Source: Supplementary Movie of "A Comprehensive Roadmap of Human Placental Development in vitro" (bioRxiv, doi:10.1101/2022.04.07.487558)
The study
The authors culture human pluripotent stem cells in defined media intended to direct them towards trophectoderm, the embryonic layer that gives rise to the placenta, and characterise the resulting cells.

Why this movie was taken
It follows living cells during the later part of the protocol. Human iPSCs (line JHU198i) on vitronectin-coated 96-well plates were kept in TE1 medium (E6 with A83-01, CHIR99021, CH5183284, BMP4 and BMP10) until day 3, then in TE2 medium (BMPs and CH5183284 withdrawn, CHIR99021 increased). Single panel, phase contrast, Incucyte S3; no fluorescent markers. The caption says imaging began on day 4 of differentiation, one image every 4 h for 9 days (another methods passage says day 5 and 14 days). The printed clock runs from 0d 0h to 9d 20h and counts from the start of imaging; the 48 frames average about 5 h apart, so spacing may be uneven. Scale bar 200 µm; field 0.79 x 0.58 mm.

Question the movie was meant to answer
How do the shape, size and arrangement of the cells, and their boundaries and nuclei, change over time, if at all?

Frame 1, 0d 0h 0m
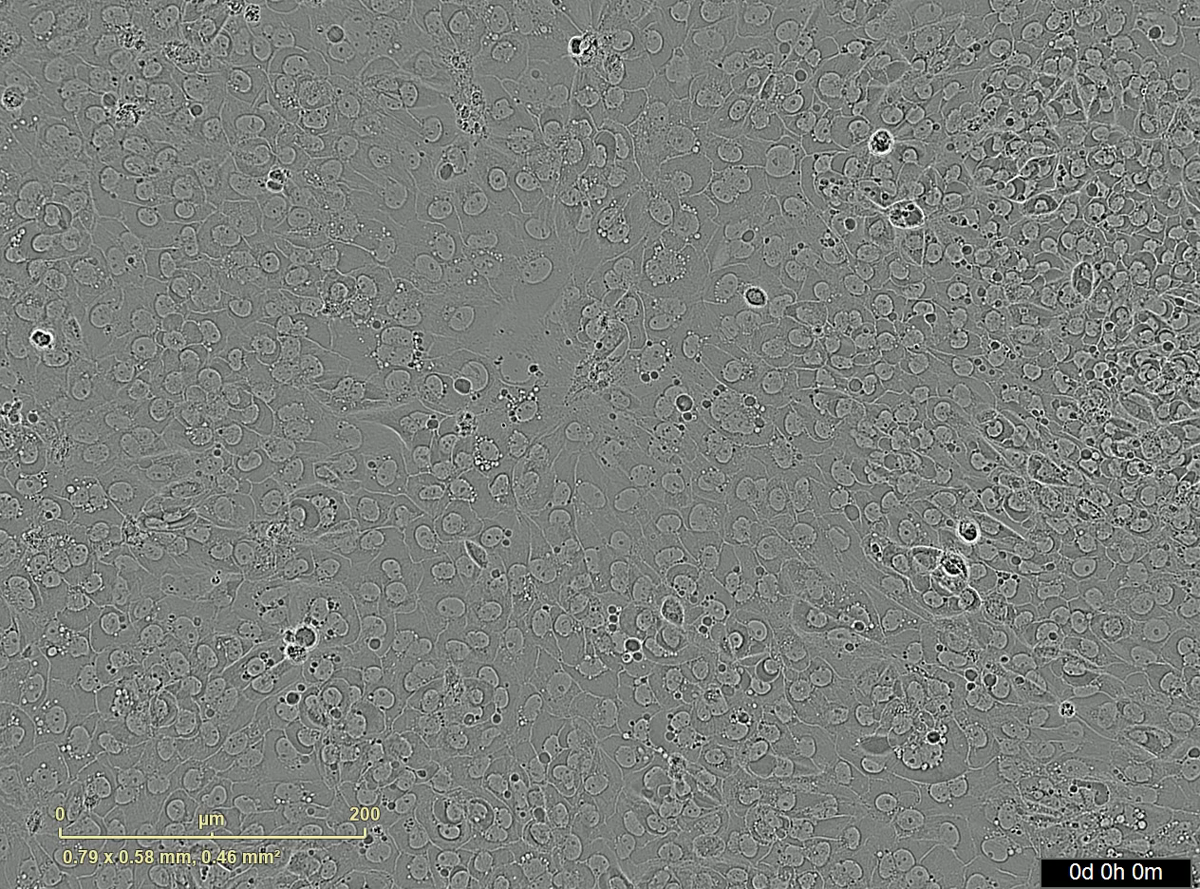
These human iPSC descendants are being pushed out of pluripotency toward trophectoderm, the epithelium that founds the placenta. From other work, BMP4 and BMP10 promote this exit, while A83-01 blocks the activin/nodal signalling and CH5183284 the FGF receptor signalling that would otherwise support pluripotent or alternative fates; CHIR99021 inhibits GSK3 and so activates WNT signalling. By now the BMPs and FGFR inhibitor have been withdrawn and CHIR99021 raised, so the movie asks whether the cells hold an epithelial form, keep dividing, enlarge or fuse. Trophoblast can do all of these, but without markers shape alone cannot establish identity.

The cells already form a flat, nearly confluent sheet, with thin, angular borders and oval nuclei, roughly 15–20 µm long, containing visible nucleoli. They no longer resemble the compact, small-celled colonies typical of iPSCs. The sheet is uneven: crowded, smaller cells on one flank give way to broadly spread cells with larger, widely separated nuclei near the centre. Many cells carry droplets or vacuoles around the nucleus, possibly lipid. Some nuclei lie close together with no clear border between them, but faint membranes could be missed, so fusion is unproven. Scattered rounded, refractile cells are probably dying or dividing.

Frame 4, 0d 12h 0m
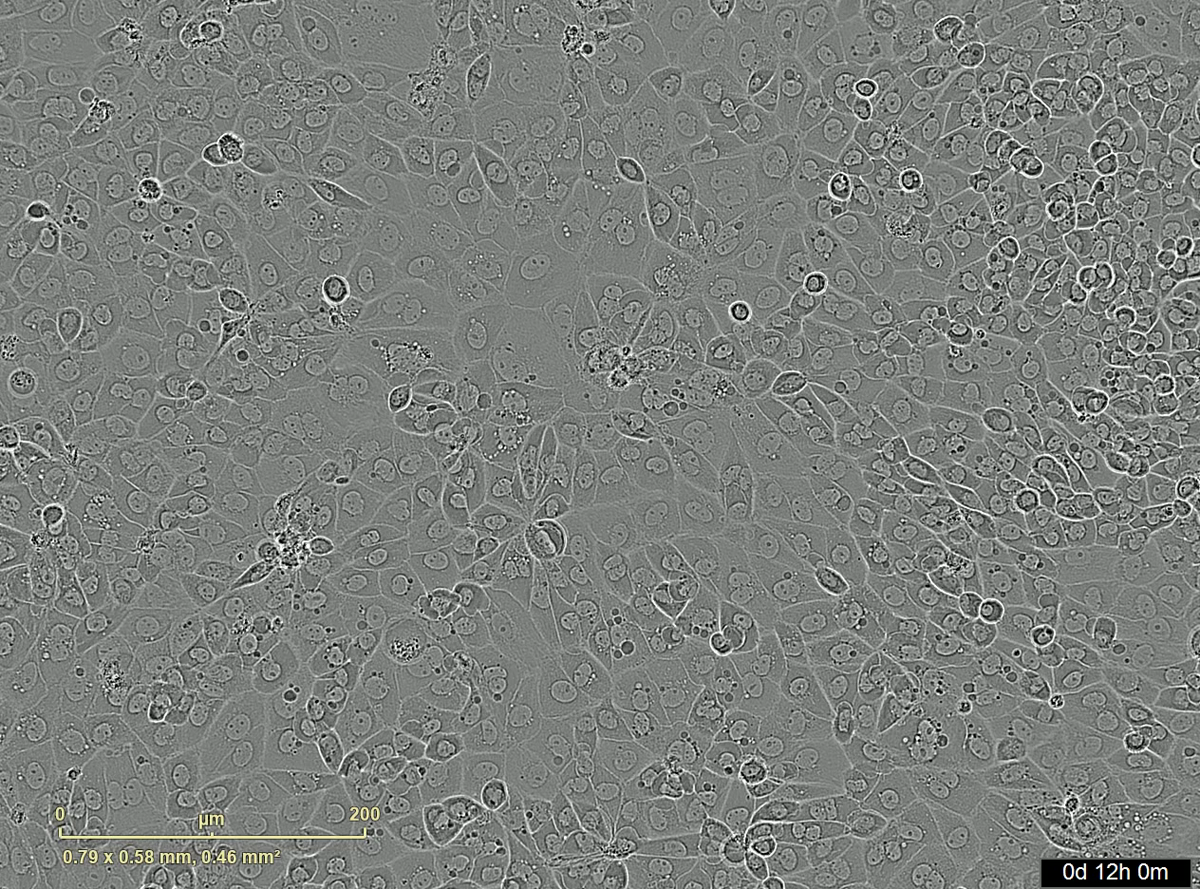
Many cells are drawing themselves up from the flattened sheet into thicker, more sharply bounded shapes while the sheet stays almost continuous. The change builds over 12 hours: by 4 h it is clearest along the crowded flank and the lower edge, and it then spreads, leaving bright-edged polygonal or spindle-shaped cells among broad, flat ones near the centre. Phase contrast brightens where cell edges are steep, so the cells have probably gained height through cortical actomyosin tension and crowding. A focus shift could add to this, but would not readily explain the patchy pattern.

Borders now separate many closely spaced nuclei on the crowded flank, which weakens the case for fusion there. Nuclei remain oval, with clear nucleoli. Rounded cells are more numerous, some paired as if recently divided, but four-hour sampling cannot distinguish mitosis from detachment. Near the centre and on the less crowded side, granular clusters with tapered neighbours probably mark dying cells being squeezed out.

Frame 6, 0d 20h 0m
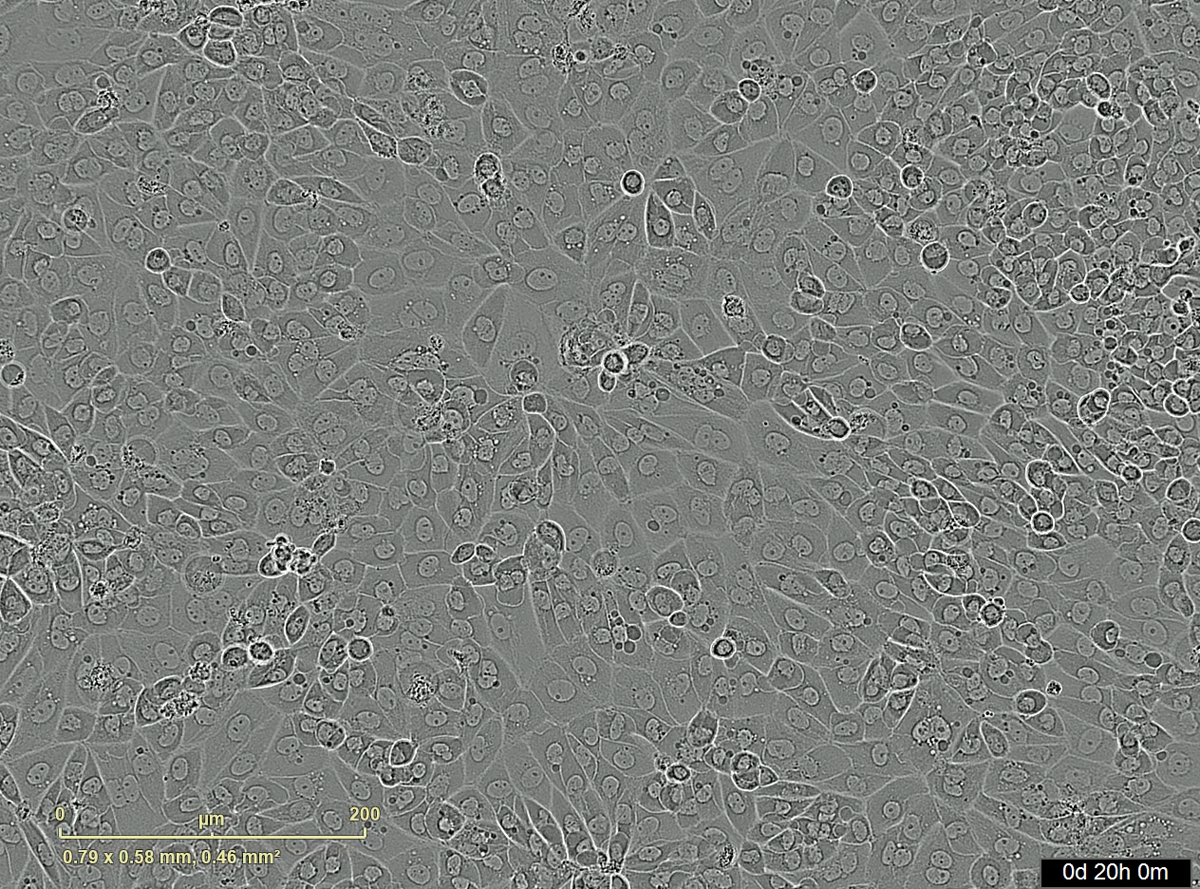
The sheet as a whole keeps gaining relief, and the less crowded region is now catching up with the crowded flank. Bright cell edges cover about 40% more of the field than at 12 h, and more than twice as much toward the lower less-crowded side, which fits contractile tension and crowding still building. The rise is not a uniform wave, because individual cells can thicken and then relax: raised cells there formed a bright-edged chain by 16 h, but by 20 h the chain had broken up, with flatter cells between the few still raised, while new groups rose around it. At the lower edge, tapered cells keep converging on one point and now form a fuller fan, consistent with sustained local pulling.

Several broad cells have kept dense granules beside or over the nucleus for all 8 h while staying flat in the sheet. Granularity alone therefore doesn't mark death; these could be lipid or engulfed debris. The raised granular clusters remain more likely sites of extrusion, and the sheet stays closed around them. Nuclei remain oval and nucleolated, borders are still visible between many cells, and nothing here demonstrates fusion.

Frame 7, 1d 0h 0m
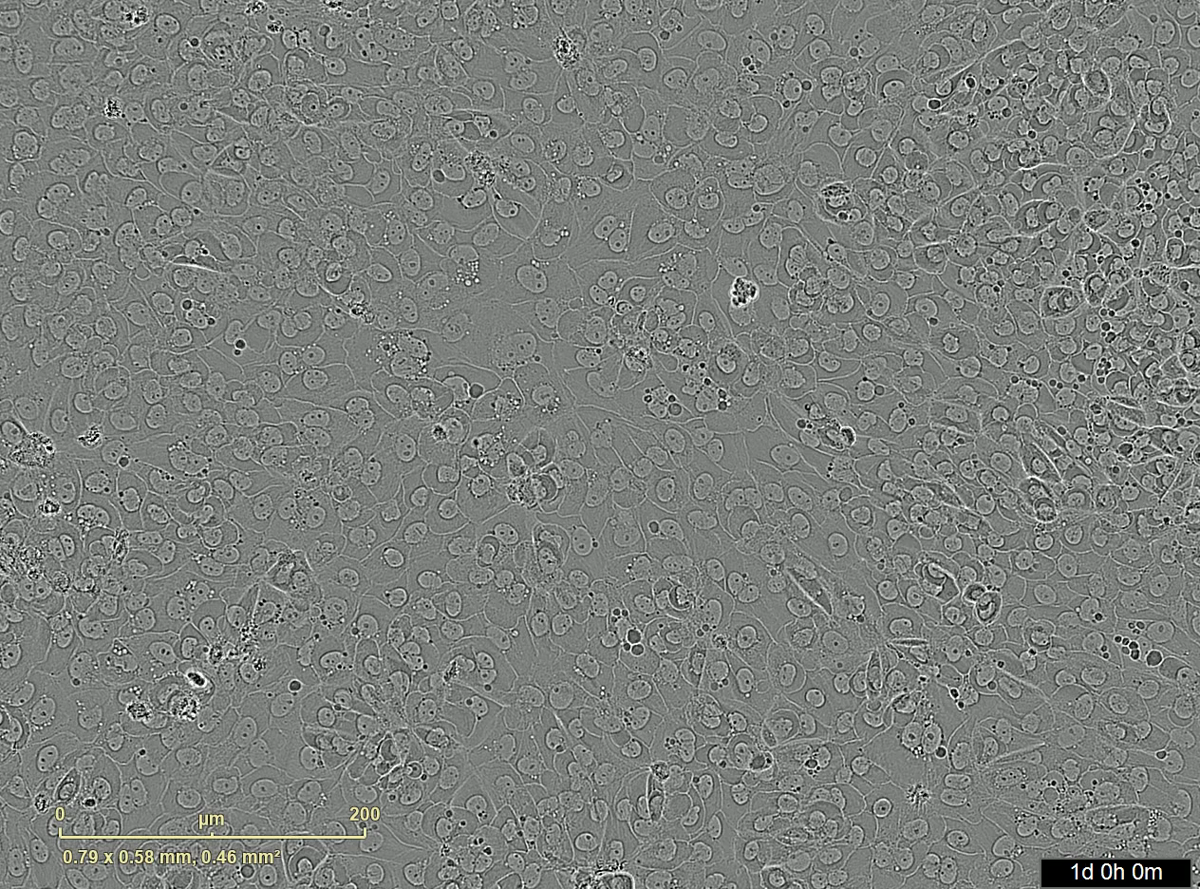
The whole sheet relaxes and flattens within 4 hours, too broad and abrupt a change for neighbour-to-neighbour tension alone. Most raised, bright-edged cells disappear, even on the crowded flank, and many straight, taut-looking borders become thin and wavy, as expected if cortical actomyosin tension falls and cells respread. A few straight ridges and spindle-shaped cells show that some local strain remains. A shared cue, perhaps fresh medium, could explain the synchrony, but no exchange is documented at this time. A focus or optical change may exaggerate the loss of bright edges, though the nuclei remain sharp.

Nearly all the smooth, rounded cells have gone too. Some probably respread and others may have washed away; this makes division a less likely explanation for most of them. A few granular, probably dying clusters and many dark droplets or vacuoles persist. The sheet remains closed, with oval, nucleolated nuclei and borders still traceable between many neighbours, so there is no sign of widespread fusion.

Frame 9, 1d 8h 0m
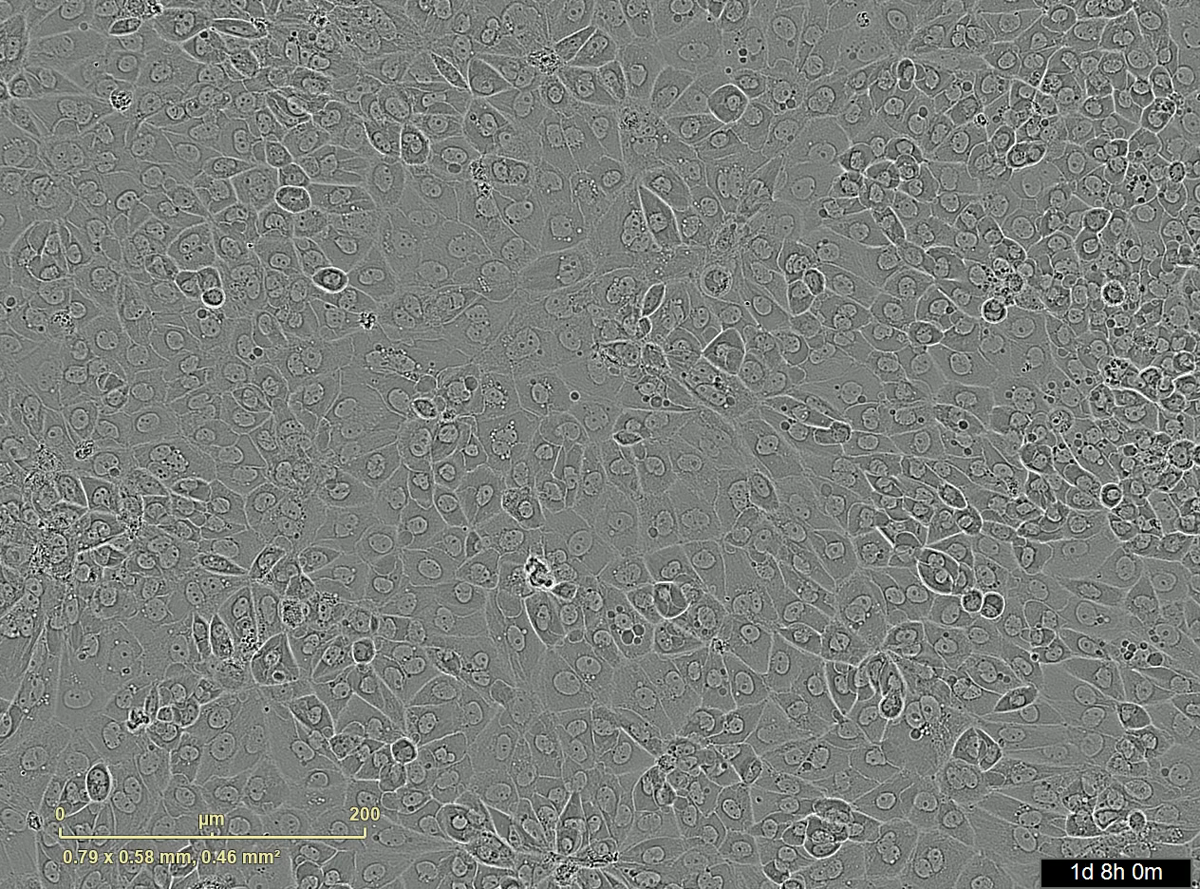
The sheet regains tension within 8 hours, so the flattening was a reversible relaxation and not a loss of contractile ability. Recovery is staggered: by 4 h borders straighten and spindle-shaped cells rise mainly along the crowded flank and in patches toward the lower edge. By 8 h bright-edged polygonal cells have returned across much of the sheet, while broad cells near the centre stay flat. Rebuilding of cortical actomyosin would fit this pace, probably fastest where neighbours are packed or already under strain. A synchronous dip with patchy recovery favours a passing shared cue, such as fresh medium, over focus alone, though no exchange is documented.

Smooth rounded cells also return. Beside one raised cell on the crowded side, a rounded cell at 4 h has become a touching pair by 8 h, suggestive of division but not proof. One granular clump disappears, probably shed, while another stays put. Nuclei remain oval and nucleolated, and the sharper borders again separate close neighbours, arguing against widespread fusion.

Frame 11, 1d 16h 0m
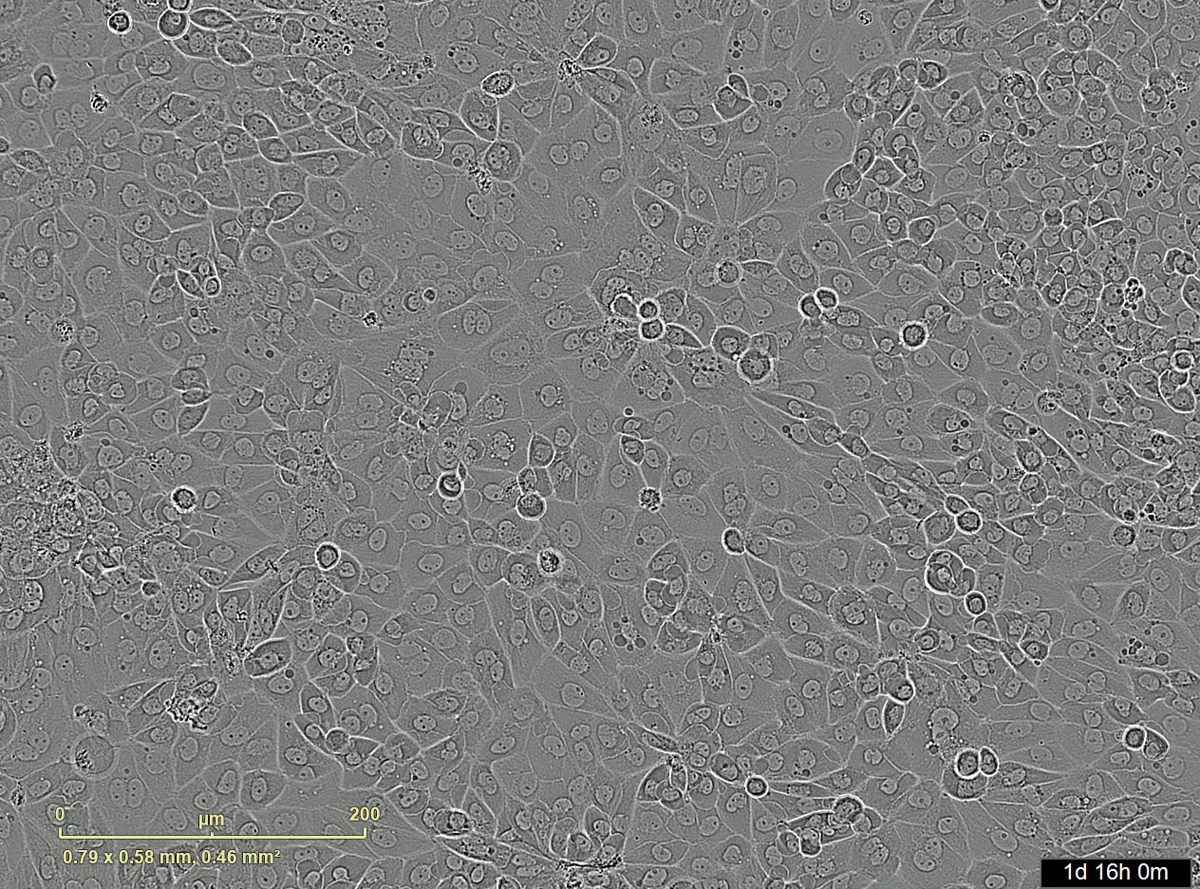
Many more cells have rounded up on the now re-tensed sheet, which suggests that raised cortical tension goes with weaker attachment, division, or both. A few rounded cells stand out at first; by 16 h they are scattered across both crowded and spread regions, including small, equal-sized touching pairs near the centre that are good candidates for recent divisions. Not all are mitotic: in the pair I suggested was a division, at least one rounded cell seems to persist at the same spot for 8 h, longer than mitotic rounding usually lasts, which weakens that reading. A coarsely granular, lobed ball near the centre probably is a dying cell.

On the less crowded side, a patch of granular, vacuolated cells becomes denser, probably through accumulating stressed or dying cells and debris. The sheet nevertheless stays closed. Between the centre and the crowded flank, raised cells reshape into a row of spindles, consistent with aligned local pulling. Nuclei remain oval and nucleolated, and traceable borders still argue against widespread fusion.

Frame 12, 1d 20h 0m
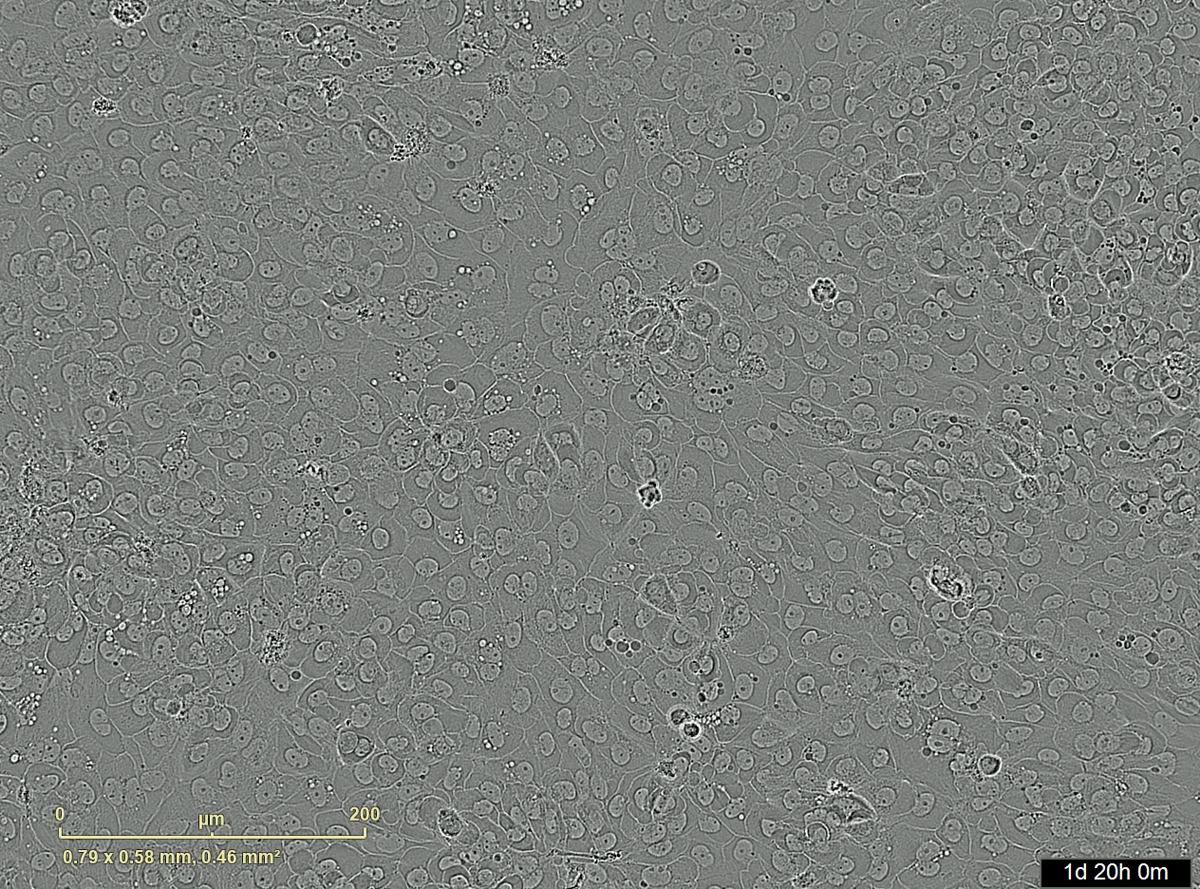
The sheet relaxes again, 20 hours after its first collapse of tension, so this looks like a recurring response to a shared cue. A roughly daily medium change would fit, with contraction building as the medium ages, but none is documented here. Within 4 hours the bright-edged cells flatten on both the crowded and spread sides, the spindle row largely loses its relief, and borders become thin and curved, consistent with falling cortical actomyosin tension.

Most smooth rounded cells disappear too, while the coarsely granular ball near the centre stays in place. Wash-off alone therefore doesn't explain the loss, and many rounded cells probably respread. Where a smooth pair sat on the crowded side of the centre, there is now a lobed, probably dying cell, which weakens that pair as a division candidate. A raised cluster nearby has also become coarsely granular, suggesting damage.

Small refractile droplets stand out around many nuclei, possibly lipid. Nucleoli remain clear and borders stay traceable between many neighbours, with no evidence of widespread fusion.

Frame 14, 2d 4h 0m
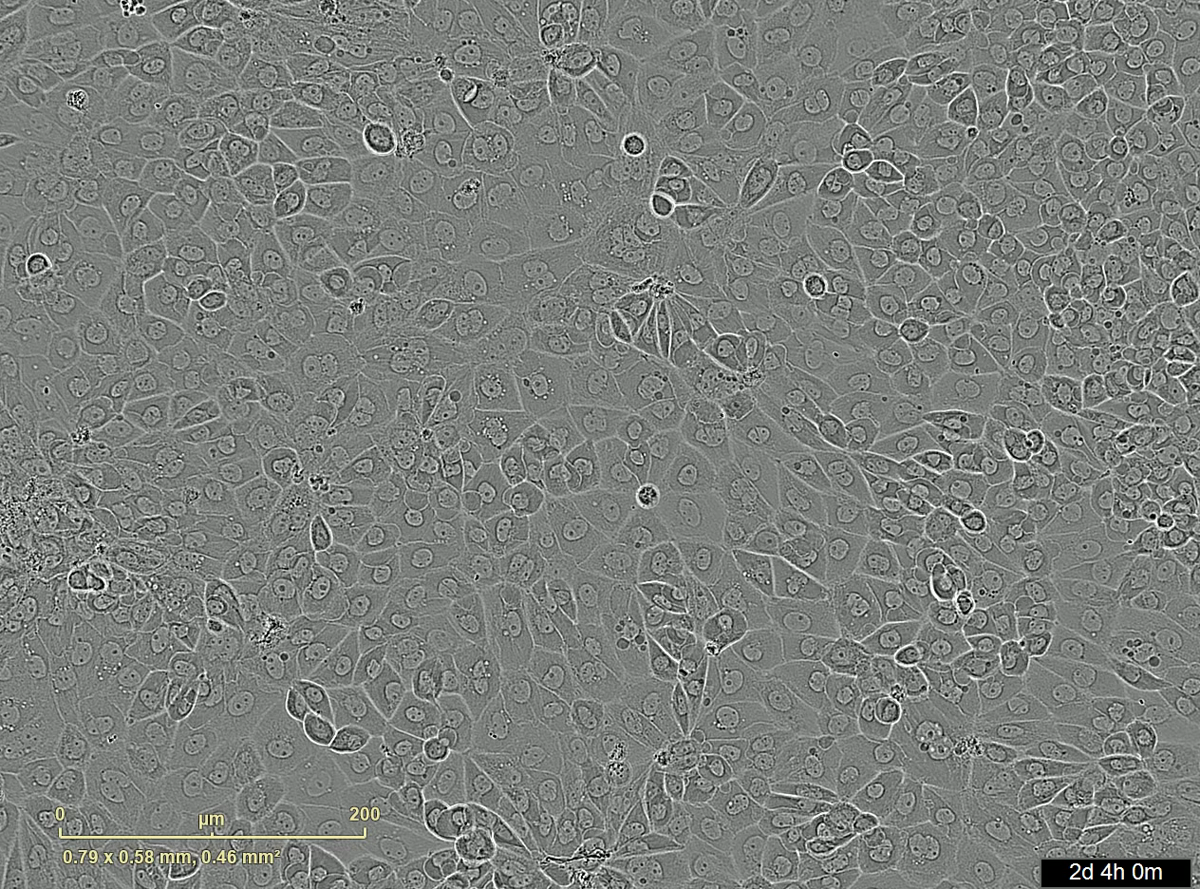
The sheet rebuilds its tension for a second time, on much the same 8-hour schedule as after the first collapse, which strengthens the idea of a repeated cue followed by reassembly of cortical actomyosin. By 4 h, borders straighten and isolated spindle-shaped cells rise. By 8 h, raised polygonal cells form connected groups along the crowded flank and toward the lower edge, while many broad central cells stay flat.

Around the granular clump above the centre, raised neighbours reshape into a fan of narrow wedges pointing at it. In other epithelia, such convergence accompanies contraction around dying cells; here the clump persists, so extrusion is incomplete. The lobed ball lower down shrinks into a compact granular sphere, consistent with continuing death.

Small refractile droplets become less conspicuous, perhaps through changed cell height or focus, but one cluster of larger vacuoles persists. The raised cluster I called damaged now contains a smooth, rounded cell, so lasting damage is doubtful. Distinct borders again argue against widespread fusion.

